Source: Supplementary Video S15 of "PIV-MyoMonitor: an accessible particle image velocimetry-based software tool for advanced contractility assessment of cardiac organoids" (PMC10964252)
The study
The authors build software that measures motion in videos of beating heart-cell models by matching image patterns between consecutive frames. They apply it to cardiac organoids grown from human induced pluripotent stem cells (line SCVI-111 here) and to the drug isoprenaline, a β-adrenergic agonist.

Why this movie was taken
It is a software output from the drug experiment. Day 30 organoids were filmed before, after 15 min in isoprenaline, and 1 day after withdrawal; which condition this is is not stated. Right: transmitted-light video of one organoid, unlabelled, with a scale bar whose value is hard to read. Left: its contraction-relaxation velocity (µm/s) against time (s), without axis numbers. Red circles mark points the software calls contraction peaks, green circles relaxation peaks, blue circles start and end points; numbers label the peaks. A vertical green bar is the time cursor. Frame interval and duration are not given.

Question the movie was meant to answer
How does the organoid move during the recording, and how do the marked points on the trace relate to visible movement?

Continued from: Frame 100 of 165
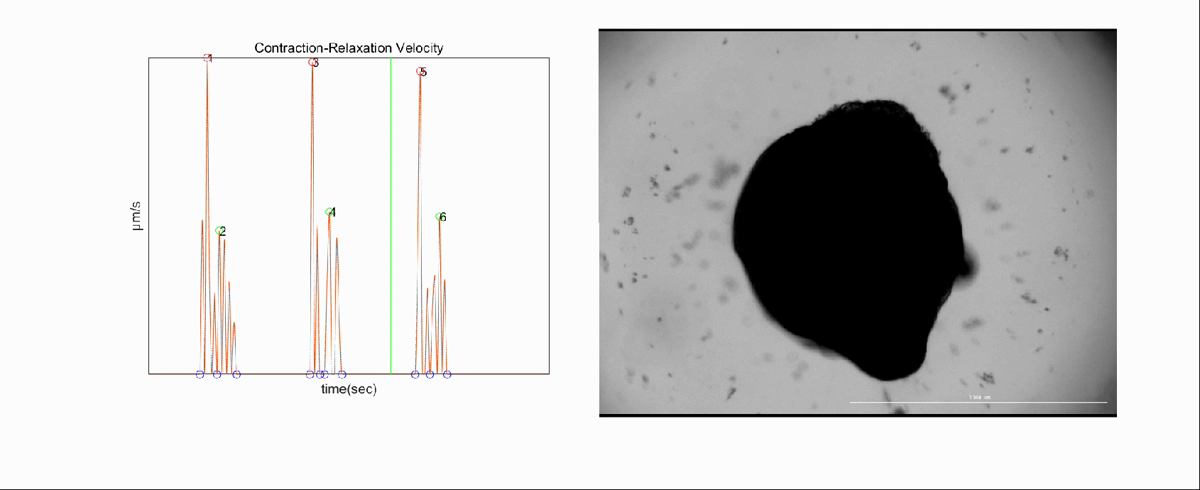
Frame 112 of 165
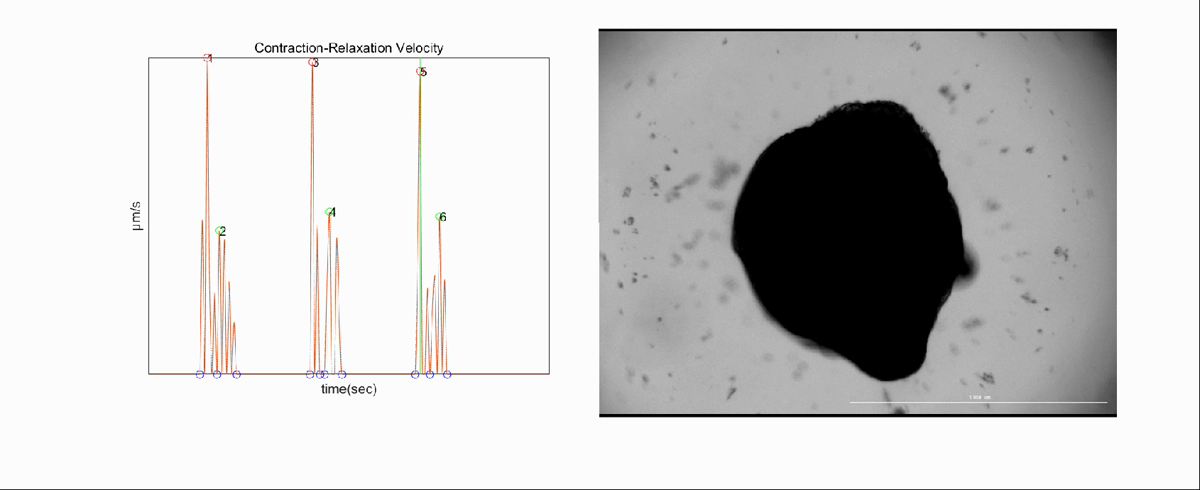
The organoid ends its second pause and starts its third contraction. Rim, flank and bulge keep their resting outline while the cursor crosses flat baseline to the marked start point. With the cursor now at contraction peak 5, the slope between rim and flank has already made nearly half of its usual indentation and the flank a similar share of its outward push. The rim has dropped only about a quarter of its usual distance, the lower lobe likewise, and the shoulder between rim and bulge has not yet moved outward.

An action potential has probably just spread through the coupled cardiomyocytes, releasing calcium that is engaging crossbridges. The slope and flank again move before the shoulder, as in the first two beats. The interval from peak 3 to peak 5 nearly matches the previous one, so the pacemaker seems to fire regularly at this rate.

Most of the squeeze has again not appeared when the cursor is at the peak, consistent with the proposed frame-pair offset. Peak 5 is slightly lower than peaks 1 and 3; with so few samples per upstroke, that need not mean weaker contraction.

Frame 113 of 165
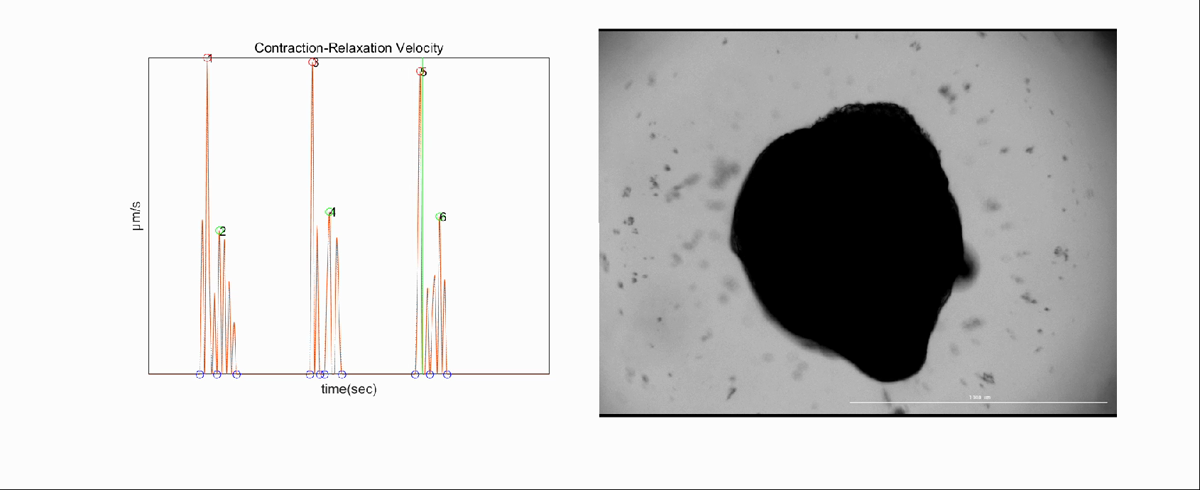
The organoid makes the main step of its third contraction. The ragged upper rim drops toward the body, the notch above the bulge sharpens, and the opposite flank pushes out into a corner with a thin, translucent edge. The lower lobe and the bulge shift outward by less than half the rim's drop, as before, while the nearby debris stays put. The rim has reached about nine-tenths of its earlier squeezes, and the shoulder between rim and bulge still has some way to go.

Three beats have now produced the same squeeze. That suggests each action potential recruits much the same coupled muscle, with calcium-activated sarcomeres pulling on a fixed architecture. The translucent corner may be a thin or poorly muscularised edge displaced by the tissue behind it, though rotation could also bring it into view.

The cursor is just past peak 5, so the main squeeze again trails the marked peak by one frame. The movement already seen at the peak shows that this upstroke was split between samples, which could explain peak 5's lower height without a weaker contraction.

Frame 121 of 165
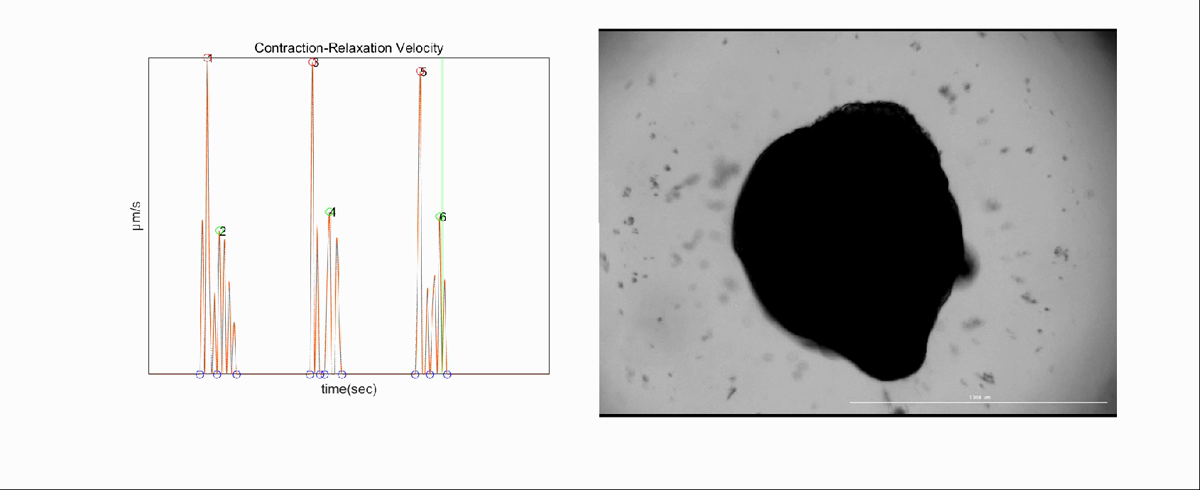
The organoid completes its third squeeze and begins to recoil, again one region after another. After a repeated image, the small spike after peak 5 matches a mixed step: the rim and the shoulder between rim and bulge finish contracting while the lower lobe already starts back. The rim, now at full squeeze, has dropped as far as in the first two beats, within about 2%. Around the blue point between peaks 5 and 6 it is still drawn in; then lobe, flank and rim recoil in two clear steps before peak 6 and another just past it. By now the lobe and flank have returned most of the way, the rim about half, and the shoulder only about a fifth.

During the rim's hold, attached crossbridges probably balance the stretched matrix and titin. Recoil then spreads as calcium removal lets enough of them detach. The equal depth of the three squeezes suggests that each beat releases a similar calcium dose into the same muscle.

Here the relaxation spikes grow toward the peak, whereas in the first beat they shrank from it. Since the regions return in the same order each time, uneven sampling is the likelier cause. One spike remains, so relaxation is unfinished.

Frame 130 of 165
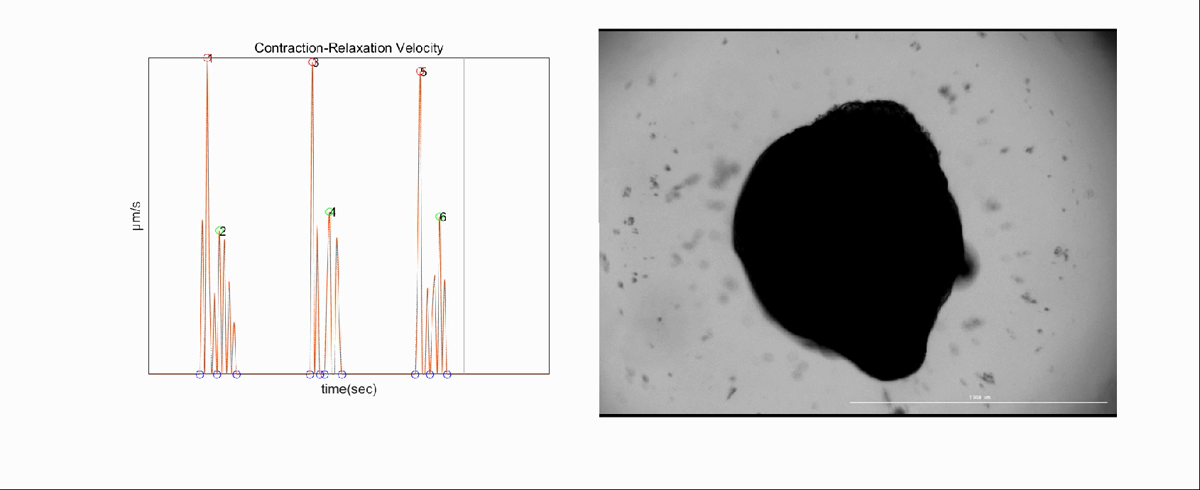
The organoid completes its third fast recoil and creeps back into diastole. The ragged upper rim lifts by nearly a quarter of its squeeze as the cursor reaches the last relaxation spike, and by a smaller step just after, so that spike matches a real movement. When the cursor passes the end point onto flat baseline, rim and shoulder are still slightly short of rest, and they ease back slowly as after the earlier beats. The flank keeps a faint corner, as in earlier rests, so this is resting shape rather than leftover contraction. Calcium is probably low again, with few crossbridges attached.

The trace ahead raises a new question. Peaks 1, 3 and 5 are nearly evenly spaced, so a fourth contraction should fall shortly before the end of the plot, yet the line stays flat there. Pacemaking cells may take longer to reach threshold this time, or the impulse may fail to spread. Alternatively, the software may omit an incomplete final beat. The earlier "steady pacemaker" reading thus rests on only two intervals; whether the margin moves at the expected time will help decide.

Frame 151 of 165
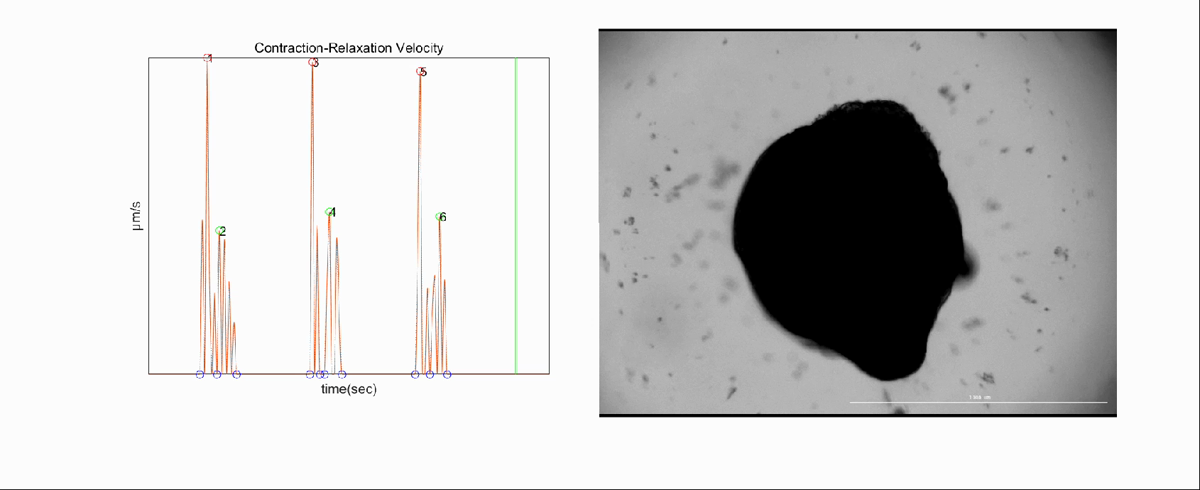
The organoid stays in diastole through this interval: its flank, notch and bulge keep close to the resting outline while the cursor runs along flat baseline. The ragged upper rim and the shoulder beside it finish the slow creep of the third recoil, a movement of only a few percent of the squeeze at the rim and rather more at the shoulder, and far too slow to register on the trace. The last end point again marks the end of fast recoil.

The present pause has lasted almost as long as each of the previous two, but not yet longer. A fourth beat on the earlier rhythm would start within the next few frames, so the stillness so far is normal rest and says nothing yet about a missed or delayed beat. If the rhythm holds, the pacemaking cells are probably close to threshold, with release channels and membrane currents largely recovered and cytosolic calcium still too low to engage many crossbridges.

The coming frames are the real test: a squeeze above a flat trace would point to a beat the software left out, whereas continued stillness would favour a longer interval or failed spread of the impulse.

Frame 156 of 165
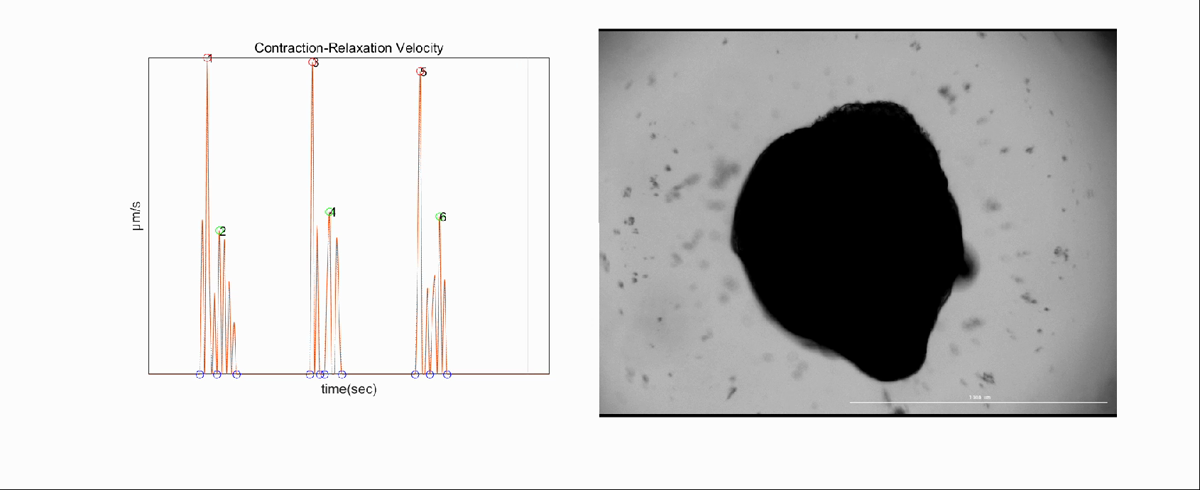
The organoid starts a fourth contraction, although the velocity trace stays flat. It rests through almost the whole interval, then in the last single step the ragged upper rim drops to more than half of its usual squeeze, the slope beside it indents, and the opposite flank pushes out. The lower lobe and the bulge shift outward as well, while the shoulder between rim and bulge has made only about a fifth of its move and the sharp translucent corner is not fully formed. The squeeze is therefore still in progress.

The movement begins 44 frames after the third contraction began, within a frame of the earlier spacings. The pacemaking cells therefore seem to have reached threshold on schedule, and the impulse probably spread through the same coupled muscle, releasing calcium and engaging the sarcomeres. That settles the doubt raised after the third beat: the flat end of the plot is not a delayed or failed beat.

The software probably drops this beat because the recording ends before it can be completed, so a flat line alone does not prove rest. In the same study's output from another organoid (Video 14), a last contraction cut off by the end of the recording is likewise absent from the trace.

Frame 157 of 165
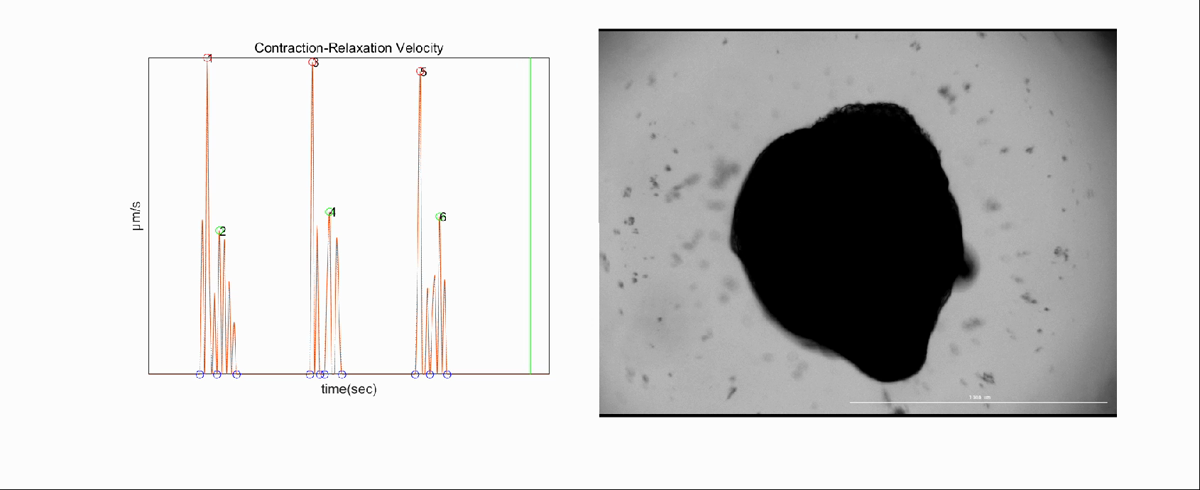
The organoid is still contracting, and this step brings the fourth squeeze close to the full shape of the earlier ones. The ragged upper rim drops further toward the body, the notch above the bulge sharpens, and the opposite flank pushes out into a thinner, more translucent corner. The shoulder between rim and bulge makes most of its late outward move, and the lower lobe and bulge also shift a little further. The nearby debris stays put, so the field is not drifting.

The comparable shape comes 44 frames after that of the third beat, which fits the regular spacing of the earlier ones.

Calcium-bound sarcomeres are probably still shortening the same coupled muscle, with little time yet for calcium removal. The cursor stands just past where an evenly spaced peak would fall, yet the trace remains flat. This strengthens the case that the software left out a real beat, probably because its relaxation would run too close to the recording's end.

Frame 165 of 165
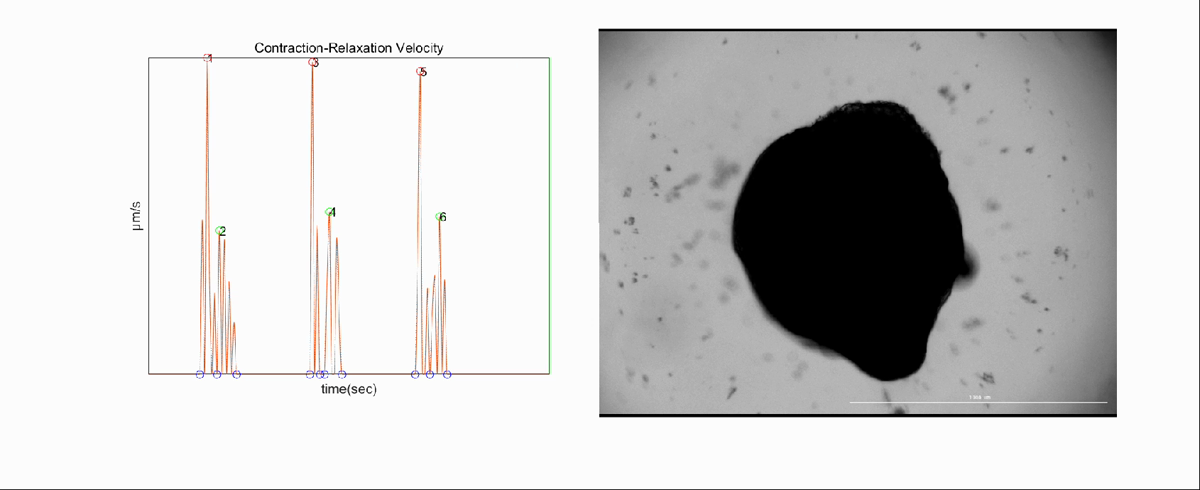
The organoid completes its fourth squeeze and then relaxes in the same regional order as before, but the recording ends before it returns to rest. The rim and the shoulder between rim and bulge creep to their fullest displacement while the lower lobe already starts back. The flank opposite the bulge follows from about four frames after the squeeze was nearly full, and the rim lifts mostly in the last step. At the end the lobe and flank have returned about four-fifths of the way, the rim about half, and the shoulder only about a fifth.

The rim stays beyond half of its squeeze for about nine frames, as in the other beats (nine to ten), and it drops just as far. Calcium removal is therefore probably detaching crossbridges on much the same schedule each time, letting stretched matrix and titin push the tissue back. Such repeatability suggests a steady beat over this short recording but cannot identify the drug condition.

The trace stays flat through all of this. By the third beat's timing, the relaxation peak would fall just before the plot's edge and the end point just beyond it. That fits the software discarding an incomplete beat, although its rule is not shown. The trace thus marks three completed beats, while the tissue begins a fourth.

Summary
The organoid is a spontaneously beating mass of stem-cell-derived heart tissue. In such tissue, pacemaking cells typically depolarise to threshold, an action potential spreads through gap junctions, and calcium release makes sarcomeres shorten. Calcium removal and elastic recoil then restore the shape. Only margin movement is visible here; the electrical and calcium steps are inferred.

The tissue rests until frame 23, then contracts four times, starting near frames 24, 68, 112 and 156 and nearing full squeeze by about frames 27, 71, 113 and 157. Real times are unknown because the frame interval is not given. Each contraction takes about two to four frames: the ragged rim is drawn inward by about 1% of the organoid's height, while the flank opposite the bulge, the shoulder between rim and bulge, and, less far, the lower lobe and bulge push out. Lobe and flank recoil first, rim and shoulder later; fast recoil ends near frames 38, 80 and 124 and is followed by a slow creep to rest. The fourth recoil is unfinished at frame 165. Beats come every 43–44 frames with the rim's drop equal to within about 2%, suggesting a steady pacemaker and constant recruitment, but this cannot reveal the drug condition.

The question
The movie answers this largely. The organoid moves by repeated change of shape with a slight shift of the body toward the lobe, while nearby debris stays put (frames 26, 69, 113). Contraction peaks 1, 3 and 5 match the main inward step, which appears one frame after each peak, as expected if each velocity compares one frame with the next. Relaxation peaks 2, 4 and 6 match real steps of recoil, not the return to rest. The small spikes also match real steps: the one after peak 3 is the end of contraction (frame 71). The drops to baseline between spikes fall mostly on repeated tissue images, so the split peaks come from frame sampling. Outer points bracket fast motion but miss the creep; inner blue points fall while the rim is held but lobe and flank are starting back. The trace misses the fourth beat (frames 156–165). Absolute velocities and motion inside the opaque mass cannot be read.

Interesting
First, regions relax in a fixed order. From half-rise to half-recoil takes about five to six frames at the lobe, seven to eight at the flank, nine to ten at the rim and nearly eleven or fewer at the shoulder, which is last to return in every completed beat. Muscle may differ regionally in calcium removal or alignment, or rotation and elastic coupling may produce the order. I am confident of the order, less of its cause. Calcium imaging with three-dimensional imaging of beating, then staining for troponin T and collagen, would test this.

Second, a creep of roughly a tenth of the rim's squeeze outlasts each marked end point, for some 20 frames. It could be viscoelastic tissue or late crossbridge release. Stretching the organoid with crossbridges blocked, and beating with SERCA inhibited, could separate these.

Third, on the trace the delay from contraction peak to relaxation peak lengthens from about five to seven to eight frames, yet the rim's own squeeze lasts nine to ten frames in all four beats. The lengthening is therefore probably a sampling effect: with images repeated unevenly, the tallest spike can fall on a different part of the same recoil. Recordings without repeated frames, analysed as displacement, would test this.

